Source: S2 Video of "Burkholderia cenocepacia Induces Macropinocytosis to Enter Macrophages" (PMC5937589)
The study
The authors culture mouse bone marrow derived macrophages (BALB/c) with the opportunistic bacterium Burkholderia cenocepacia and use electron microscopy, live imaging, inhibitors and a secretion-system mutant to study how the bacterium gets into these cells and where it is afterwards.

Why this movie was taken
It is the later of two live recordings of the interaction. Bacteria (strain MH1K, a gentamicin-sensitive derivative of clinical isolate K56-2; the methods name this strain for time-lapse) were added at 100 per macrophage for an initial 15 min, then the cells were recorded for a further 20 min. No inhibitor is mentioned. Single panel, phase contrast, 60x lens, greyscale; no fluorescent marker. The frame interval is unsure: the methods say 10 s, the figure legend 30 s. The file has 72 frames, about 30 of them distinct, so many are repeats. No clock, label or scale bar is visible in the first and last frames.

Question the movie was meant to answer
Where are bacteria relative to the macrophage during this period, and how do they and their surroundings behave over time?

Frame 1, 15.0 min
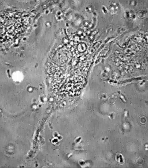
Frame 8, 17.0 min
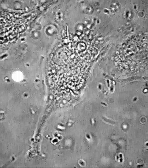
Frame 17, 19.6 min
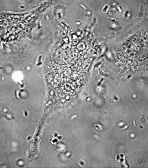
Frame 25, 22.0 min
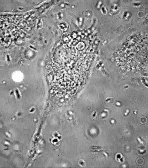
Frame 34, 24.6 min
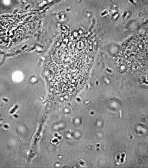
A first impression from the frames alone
A rod keeps turning end over end in a vacuole that stays nearly the same size. Seen: the rod is upright, oblique, compact or crosswise in different images while the round rim persists with little change of width. Established: new macropinosomes usually shrink and mature over minutes, and this bacterium's vacuole is reported elsewhere to delay maturation. Inference: the compartment is fluid-filled and not drawn tight, and either water loss is blocked or most shrinkage happened before recording. The source of turning is unknown, so live swimming inside the vacuole is a possibility rather than a result.

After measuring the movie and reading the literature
Bacterium changes direction inside one macrophage vacuole
In one macrophage, a rod-shaped bacterium points in many directions while it stays inside a round compartment whose outline narrows only slightly; the authors already report the movement, and its cause is untested.

The tests that would settle cause and enclosure cannot be run here: no killed or non-motile bacteria, no fast frames, no z-stack, no lumen marker in the live cell. What follows concerns one vacuole in one macrophage, in 30 different images.

Seen: a rod lies inside a round rim and points in different directions. My first angle rule accepted 27 of 30 images, but it also finds false rods at 19% of random cytoplasm sites. A strict rule has 2% false rods and keeps 18 images, which still span 25 to 175 degrees. Rods drawn at known angles are read with a median error of 3 to 7 degrees, so the reorientation is real. Whole turns are not shown. Steps between images are close to random (P = 0.10); one smooth stretch, frames 29 to 41, was picked afterwards.

The rim narrows slightly. Two estimators give 8.9% and 6.7% over the movie, and 6.4% and 4.0% when the ends are left out. The trend survives correction for autocorrelation and contrast, and nearby droplets do not narrow. Against it, contrast falls with time and the change is about one pixel or less. 'Nearly the same size' is thus fair by eye, with a probable slow decline beneath it.

Meaning: a roomy, fluid-filled vacuole is the simplest account, and dextran around a bacterium in fixed cells fits. The cause of turning is open. Heat alone should scramble the angle of such a rod in 30 s by calculation, so swimming is unnecessary; a turning vacuole is also possible. The other movie does not decide it: its rod drifts over 50 to 140 degrees in 22 images and its rim widens before narrowing. I withdraw an earlier reading that it stood still.

Blocked shrinkage is weak. Sterile macropinosomes in this cell type lose about 80% of volume between 5 and 15 min, but here recording began at 15 min, entry was unseen, the clock is inconsistent and no empty vacuole was followed.

The main observation is the authors' own: Results, Discussion, Figure 5 and the video caption say the bacterium moves freely in a macropinosome, and Figure 5 shows this vacuole. Moving Salmonella Paratyphi A in spacious phagosomes is also in print. What remains is a measurement from one vacuole: angles in 18 images and a 4 to 10% narrowing. A dextran time course with live, killed and non-motile bacteria would be needed to make more of it.

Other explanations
Cause of turning (exclusive, if the rod is enclosed): thermal motion with wall contact, about 50%: predicts near-random angles, as measured (P = 0.10); the f29 to f41 run would need hindrance and is post hoc. Swimming, about 25%: motility genes are raised in intracellular bacteria, but no propulsion can be seen. The vacuole turning with the rod attached, or stirring by the cell, about 25%: the round rim bears no mark.
Enclosure: rod above or below the cell, about 10%: it would have to follow a moving rim; no z-stack. Exchange of bacteria between images, about 3%: intervals are long, no entry or exit seen.
Size: focus or optics mimic narrowing, about 30%: falling contrast for; droplets and contrast adjustment against. Bacterium blocks shrinkage, about 10%: no empty or killed-bacterium vacuole in the same cells. Most shrinkage happened before recording, about 40%: entry was not seen; fits the slow trace and cannot be excluded.

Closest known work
Nearest: PMC5937589 (opened), the source: same vacuole, movement reported. Left over: numbers for angle and rim width.
PMC9012535 (opened, passages): Salmonella Paratyphi A motile in U937 macrophages, concluded to be in spacious phagosomes; the flagellin-mutant test described was for cytosolic motility. Same: movement in a roomy macrophage compartment; differs: species, dextran label, frame rate.
PMC9203271 (opened, passages): M-CSF macropinosomes in mouse bone-marrow macrophages shrink to roughly 20% of volume from 5 to 15 min. Same cell type; differs: no bacteria, fluorescent lumen, earlier window.
PMC3296584 (opened, passages): raised motility genes and delayed maturation for intracellular B. cenocepacia; the passages read give no vacuole size or rod motion.
PMC8376066 (opened, passages): Acinetobacter in spacious macrophage vacuoles at 5 to 7 h.

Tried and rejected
Coarse ring fit: too coarse and locked at 4.5 px. Moment angles: unreliable when the rod is off-centre. Loose template rule: 19% false rods, so only the strict 18 images carry the claim. Centre-jitter precision test: uninformative by design. First droplet tracker merged two droplets; replaced by a per-image peak median. Claim that the S1 rod is held still in a tighter vacuole: rested on a chosen stretch and unequal pixel scales, withdrawn. Swimming cannot be tested at this sampling. A remembered 1994 Salmonella paper was not found and is not used.

